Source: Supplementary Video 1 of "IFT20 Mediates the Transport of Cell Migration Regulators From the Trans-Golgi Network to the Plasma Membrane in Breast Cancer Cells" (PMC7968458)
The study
The authors examine what IFT20, a subunit of the intraflagellar transport system best known from cilia, does in breast cancer cells that have no primary cilia. They use 4T1, a mouse breast cancer epithelial cell line, and study where IFT20 is in the cell and how it relates to cell migration.

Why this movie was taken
It adds live imaging to the localisation work on fixed cells. 4T1 cells were transfected with IFT20 fused to EGFP (green, the only channel) and filmed about 24 h later at 37°C and 5% CO2 on a DeltaVision system; images were deconvolved. There is no other marker and no drug treatment is mentioned. Single panel, 92 frames, scale bar 15 µm. The printed clock runs from 00:00:00,000 to 01:31:00,012, which read as h:min:s is about 1 min per frame; the Methods instead state 1 s intervals, so the true time scale is unsure.

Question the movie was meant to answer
How is IFT20-EGFP signal distributed in a living cell, and does it move, and if so where and in which direction?

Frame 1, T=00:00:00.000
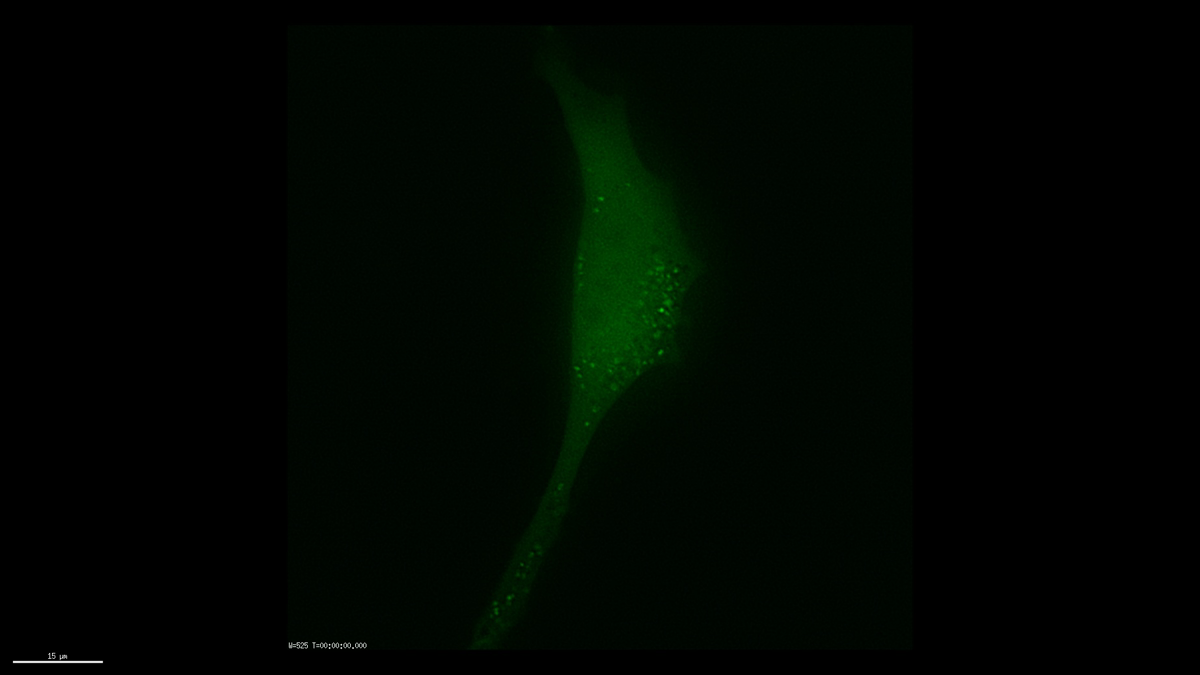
This 4T1 cell has no primary cilium, yet it is making IFT20-EGFP, a subunit of the machinery that carries cargo along ciliary microtubules. In ciliated cells, IFT20 also sits at the Golgi, held there by GMAP210, and helps send vesicles to the cilium; in T cells, which lack cilia, it supports receptor recycling to the immune synapse. The experiment asks whether IFT20 here also rides on moving membrane carriers and, if so, where they go.

The cell is stretched out, with a broad process at one end and a long, thin one at the other. IFT20 exists in two pools: a diffuse one filling the cytoplasm, probably soluble protein raised by overexpression, and discrete puncta. The puncta crowd along one flank and the base of the thin process, with more strung along that process and very few toward the broad end. The smooth central area they skirt probably holds the nucleus, its edge blurred because a fusion this small could enter it. Small dark spots among the puncta suggest unlabelled vesicles or vacuoles in a membrane-rich region, so the puncta are plausibly Golgi-derived or endosomal carriers, though aggregates are possible. Without a Golgi or microtubule marker, neither identity nor direction can be settled yet.

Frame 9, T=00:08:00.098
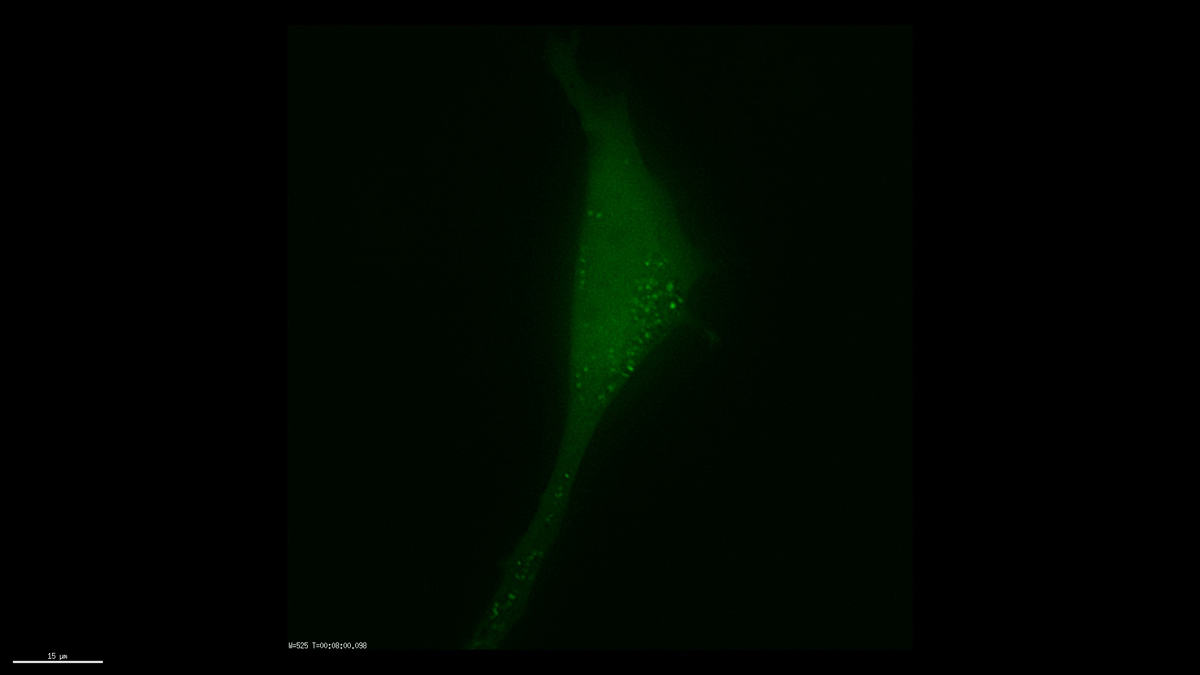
The cell is remodelling its edge, and most IFT20 puncta keep to the same neighbourhoods as it does so. The flank beside the main cluster pulls in its lower corner, probably through actomyosin contraction and loss of adhesion, while a slender protrusion buds from the same flank. Its tip moves outward about 4 to 5 µm over the last five or so clock minutes, so it is more than a retraction fibre left behind; actin-driven growth is likely. That speed, near 1 µm/min, favours the printed clock over 1 s frames. The broad end narrows toward a thinner process.

The puncta crowd closer to the withdrawn flank, consistent with being carried along by the shape change. A small pair near the other edge shifts about 2 µm along the cell toward its middle, and puncta far along the thin process barely move. One bright punctum behaves differently. It sits at the base of the thin process until 2 min; a minute later it is gone and a punctum lies about 6.5 µm tipward, which then slides another 2 µm the same way and slips partly back. If this is one object, it has made a run that its neighbours did not share, which suggests motor-driven transport, although the jump falls between frames and cannot be followed. No puncta are visible in the new protrusion.

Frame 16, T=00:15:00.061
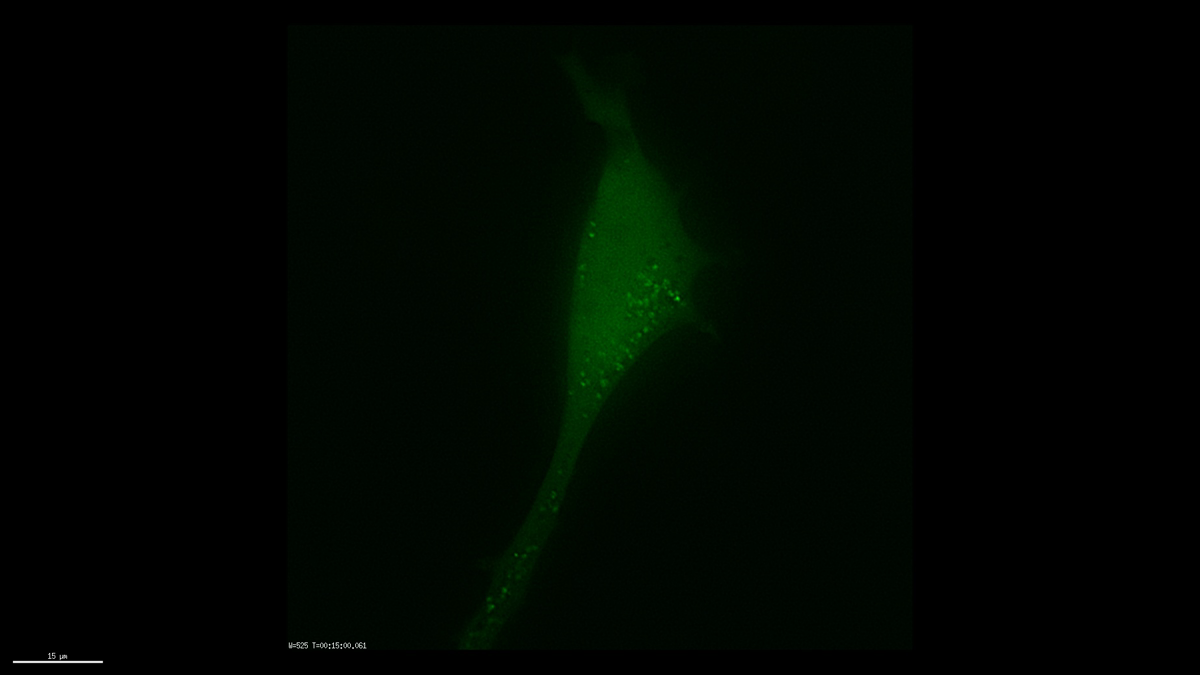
The cell is pulling in at its upper end while it probes outward elsewhere. A neck now separates the short process from the body, and the short process's tip draws back about 2 µm, probably through actomyosin contraction. A thin sheet nevertheless spreads beside that process, so protrusion and contraction coexist there. The first flank protrusion has stalled, while a second grows about 3 µm from the flank's upper corner, and a small ruffle appears beside the long process.

Within the long process, IFT20 puncta now move in opposite directions at once. The bright single punctum advances about 5.5 µm toward the tip from 9 to 15 min, sliding past a closely paired punctum that stays near its place. From 13 to 15 min a fainter one and the innermost distal punctum drift about 1 µm the other way. Opposite motion within the same narrow shaft is hard to explain by cytoplasmic flow, so some of these puncta are probably carried by motors, most likely along microtubules, which are not labelled here.

The pair at the far edge turns from lying across the cell to lying along it and ends 2 to 3 µm nearer the long process, continuing its slow earlier shift; flow or reshaping could explain that. In the main cluster, some IFT20 forms arcs around dark spots, favouring vesicle membranes over solid aggregates, although deconvolution can exaggerate dark centres.

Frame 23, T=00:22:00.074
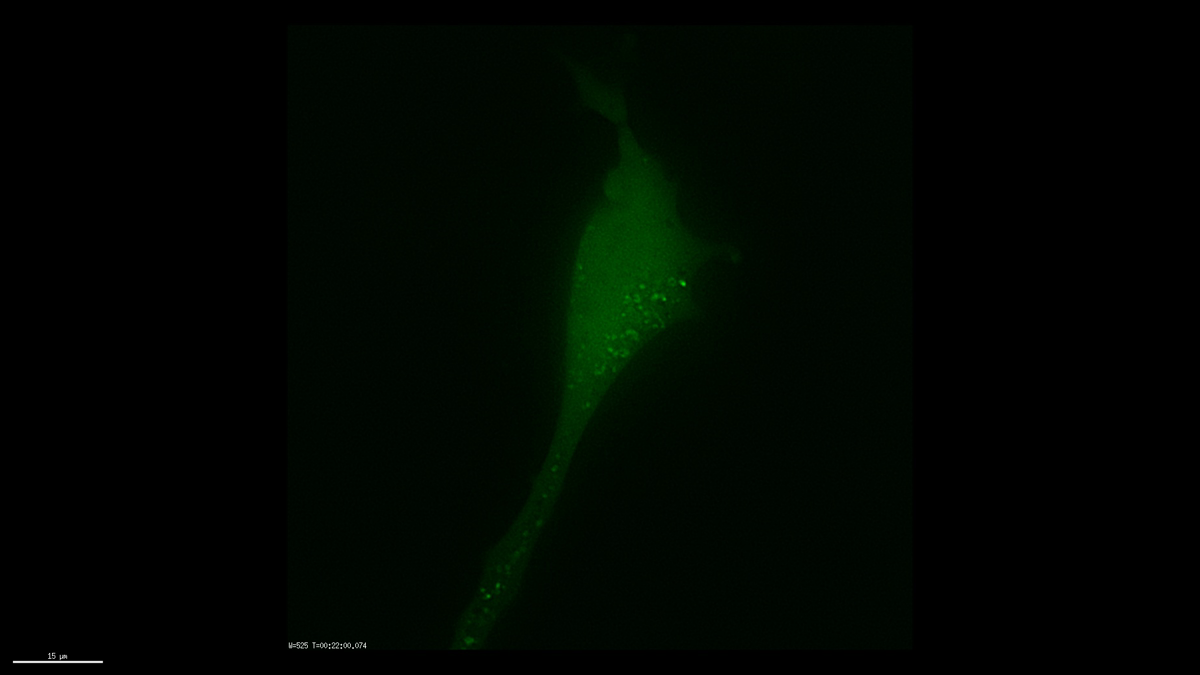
The cell is contracting hard at its short end. The neck cinches to a thin strand, the short process beyond it shrinks, its side sheet narrows to a strip, and the body narrows below. A rounded bulge appears on the shoulder by about 20 min and persists. It could be a bleb pushed out by cortical pressure, though a bleb usually retracts within a minute or two, so a fold left by uneven contraction also fits. On the flank, the lower spur withdraws while the upper projection thickens to a knobbed tip. The ruffle beside the long process broadens into a low sheet.

Two-way movement of IFT20 puncta in the long process becomes clear. The bright single punctum advances another 3 µm tipward, after backing up about 2 µm at 18 to 19 min. The closely paired one moves about 4 µm toward the body and a fainter one about 2 µm, while the innermost distal punctum comes about 4 µm bodyward, mostly by 17 min. The single punctum has now passed both bodyward-moving ones. Passing and reversing favour bidirectional motor transport over flow; similar runs, pauses and reversals are known for cargo carrying both kinesin and dynein (PMC10662051).

In the main cluster the puncta rearrange without a clear net shift. Several show clear rings, strengthening the vesicle reading. The pair on the far edge is lost by 20 min, perhaps through leaving focus.

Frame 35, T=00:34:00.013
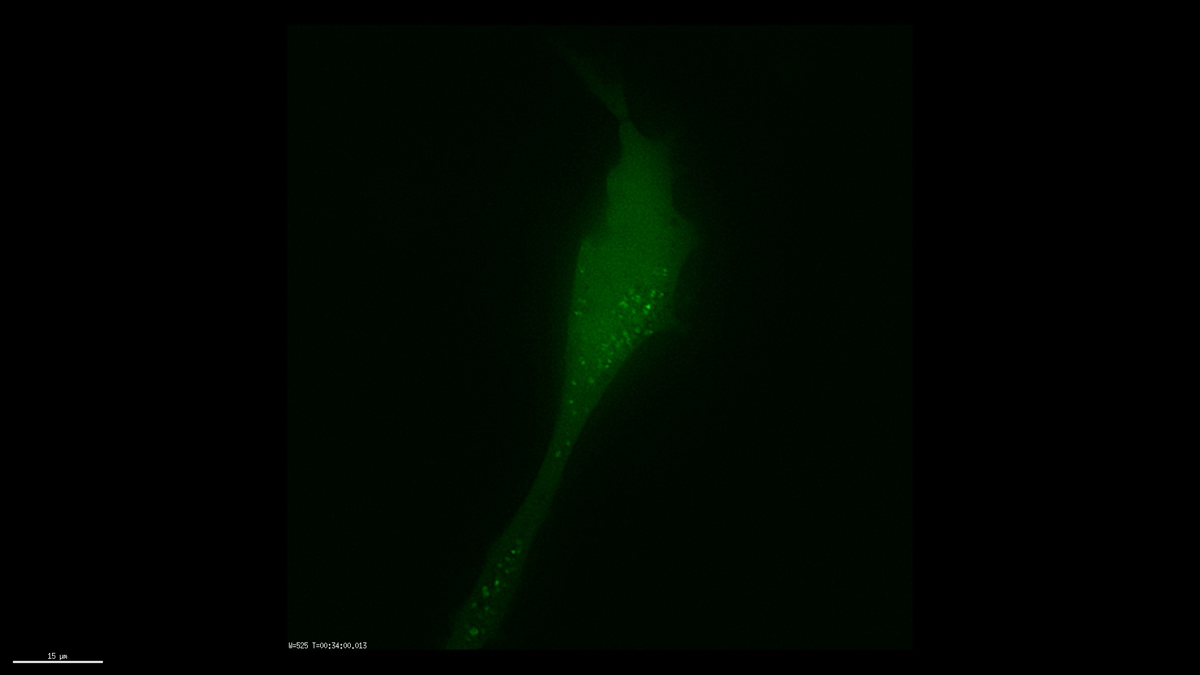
The cell withdraws its flank projection while its contraction below the neck partly relaxes. The projection's tip retreats about 7 µm in 12 clock minutes, leaving a blunt corner, probably because its actin support and adhesion fail. The body just below the neck widens again, and the earlier bulge merges into this broader lobe, bounded by a deepening notch. Cytoplasm has probably been squeezed back toward the short end, reversing the earlier flow, while the short process itself keeps thinning.

The outer edge of the main IFT20 cluster moves inward by about 3 µm with the flank, again fitting passive carriage. Rings are less obvious, perhaps from a change in focus. At the far edge a punctum reappears from 23 to 25 min near where the pair was lost, which supports focus as the reason for that loss.

The middle shaft of the long process empties by about 30 min because its IFT20 puncta leave in both directions. The paired punctum and the fainter one travel about 4 µm farther toward the body, and the pair then settles near the base, while the bright single punctum joins the distal group by 23 min. The shaft outline hardly changes meanwhile, so cell shape is an unlikely cause. The carriers have been sorted to either end of the shaft, as expected if they move on microtubules under opposing motors, though motors are not shown directly.

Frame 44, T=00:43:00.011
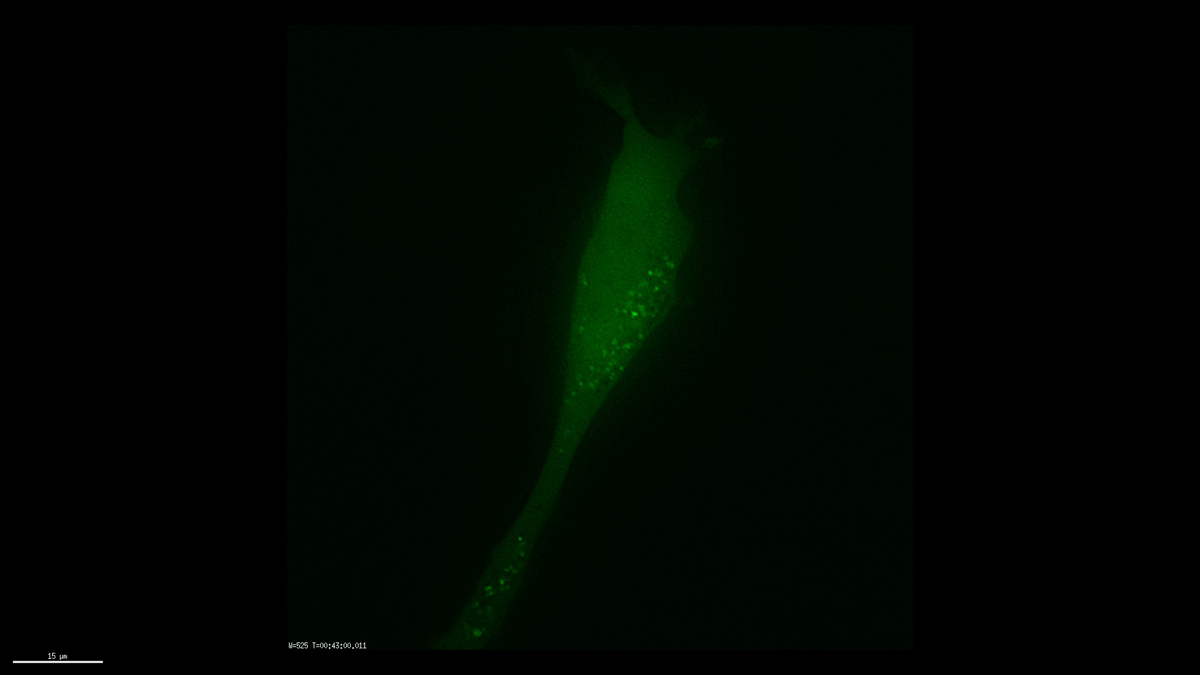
The cell is starting a new protrusion at its short end, on the shoulder beside the thinning process and on the same side as the main IFT20 cluster. Faint fingers appear there by about 38 min, and by 43 min one reaches roughly 6 µm out, ending in a brighter tip. Actin-driven extension is likely; the tip signal is probably diffuse IFT20 in a thicker ruffle, as no puncta clearly enter it. The body meanwhile smooths its outline: the notch on the opposite side fills in, and the flank's blunt corner withdraws, suggesting that local contraction is easing.

The IFT20 cluster now forms a longer band along that flank, its upper end 1 to 2 µm closer to the short end, while puncta thin out at the base of the long process. This shift points toward the new protrusion, but reshaping or flow could still produce it. Along the long process, the middle shaft stays clear; the innermost of the distal puncta sits about 2 µm nearer the body, mostly gained early, while the others hold station.

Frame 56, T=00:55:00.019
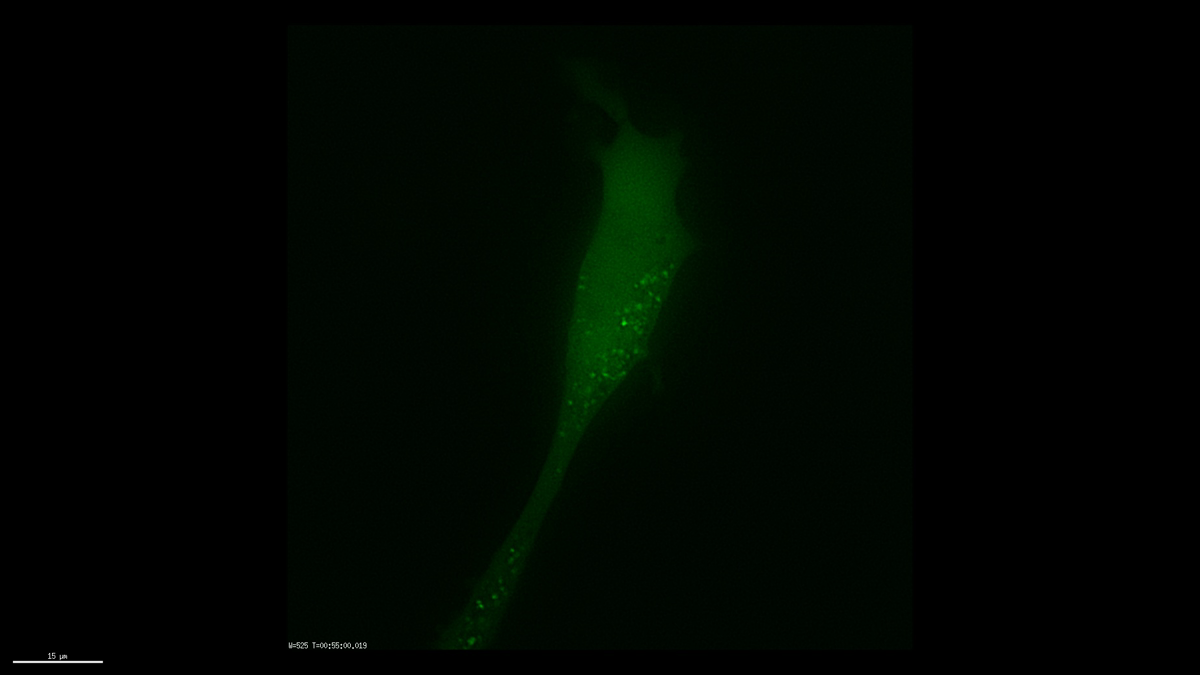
The cell abandons its new short-end protrusion within about 5 clock minutes, leaving only short stubs, so actin growth there probably failed to gain lasting adhesion. From about 49 min a corner forms on the opposite shoulder, a very thin sheet starts to fill the gap between it and the neck, and the body below narrows between concave edges, suggesting tension between anchored points. The upper flank corner sharpens, and a small spur with a faint finger emerges low on the flank, beside the main IFT20 cluster.

IFT20 puncta in most of the cell now shift toward the tip of the long process. The main cluster's contents move a little over 1 µm that way, including its brightest punctum, two puncta at the process base advance about 4 to 6 µm, and the distal group follows by 2 to 3 µm, mostly after 49 min, with its members keeping their spacing. A dark, unlabelled spot in the shaft, probably a vacuole, slides the same way. Such shared movement favours cytoplasmic flow or stretching here, unlike the earlier opposite movements in the shaft. The cluster's upper end stays near its place, weakening my suggestion of movement toward the short-end protrusion.

IFT20 again forms arcs around dark spots, supporting the vesicle reading, while a dark spot without a clear IFT20 rim appears near the upper flank corner.

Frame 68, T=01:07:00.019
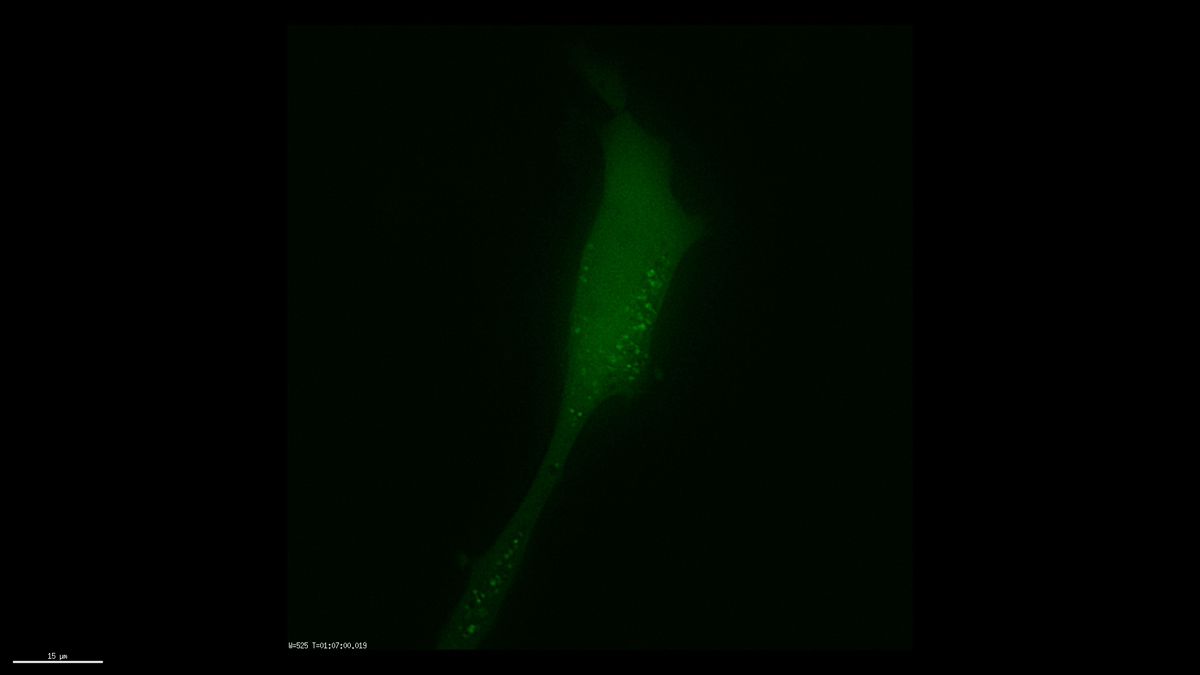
The cell is extending its lower flank and spreading a thin sheet at the short end, even as the neck tightens. The sloping edge beside the base of the long process becomes a blunt shelf by about 61 min and reaches some 5 µm lower, probably through actin-driven spreading; the upper flank corner sharpens and shifts 3 µm toward the short end. The opposite shoulder rounds off, but a faint sheet with a ruffled margin reaches about 5 µm beyond it, and the neck thins almost to a point.

IFT20 puncta occupy part of the new shelf and hug the flank more tightly, with dark gaps between them. They could be entering with the cytoplasm rather than being delivered there. The far-edge puncta shift only 1 to 2 µm toward the short end.

In the long process, contents move against each other again. A dark vacuole emerges from the base at about 61 min and travels some 6 to 7 µm tipward, with a faint IFT20 punctum beside it for part of the way. The distal puncta meanwhile come about 2 µm bodyward by 63 min and then slip partly back. One bulk flow cannot explain both easily, so transport of the vacuole is plausible.

A lone punctum lies beyond the cluster at 64 min; at 65 min one sits about 4 µm nearer the short end, roughly 10 µm beyond the cluster, and by 66 it is gone. This could be a fast motor-driven run or passages through focus.

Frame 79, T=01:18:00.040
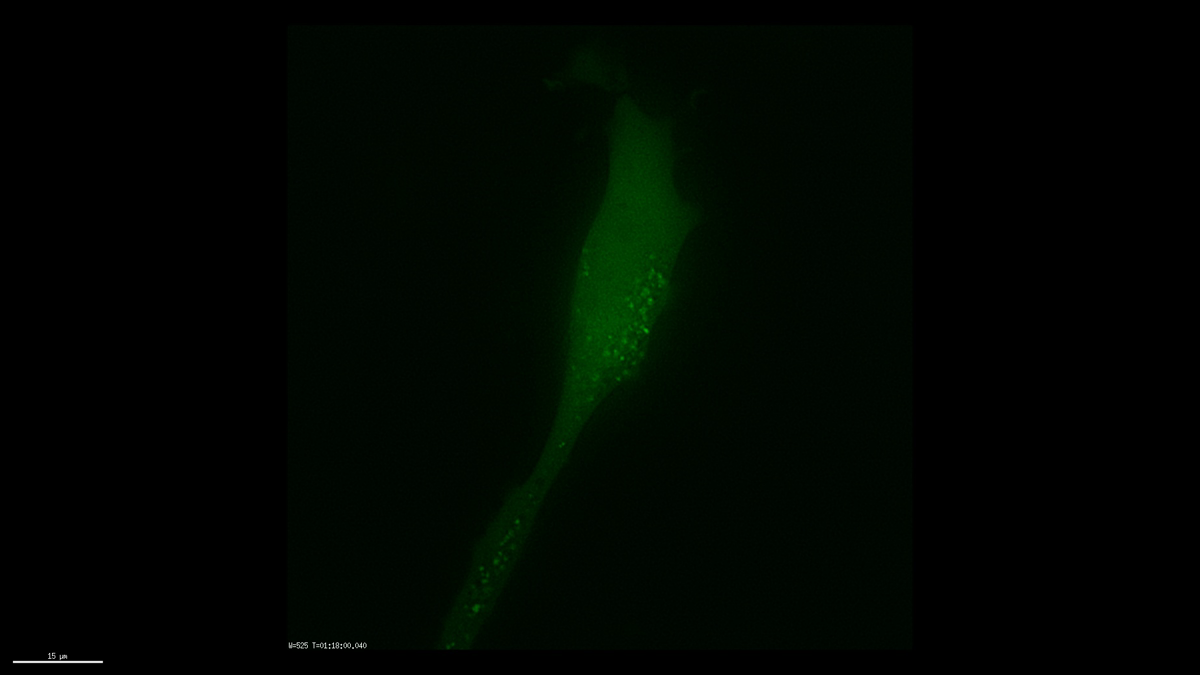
The cell turns its long process active again while withdrawing the lower-flank shelf, which loses about 3 µm and leaves a smoother slope, so that spreading probably failed to hold. The small ruffle beside the long process becomes a thin sheet whose inner edge advances roughly 10 µm toward the body, mostly after 01:12, plausibly through actin-driven lateral spreading. At the short end, the shoulder on the main cluster's side squares into a corner and sends out fingers about 5 µm long from 01:13. The dim piece beyond the neck broadens and pushes out a sideways finger. It is still protruding, so it is probably living cytoplasm joined by a very thin strand, although pinching off is possible.

The distal IFT20 group shifts about 4 µm toward the body, largely keeping its spacing, and puncta appear from beyond the field edge. That reverses the earlier tipward shift and favours local flow or stretching for the group itself. The other end of the shaft moves the opposite way: the dark vacuole creeps about 2 µm tipward, and between 01:16 and 01:18 a punctum at the process base probably advances nearly 5 µm tipward, appearing as a pair at the end. Local flows converging on the shaft could contribute, but the last step is quick against slow neighbours and fits a motor-driven run. The main cluster stays near its flank, shifting by about 1 µm.

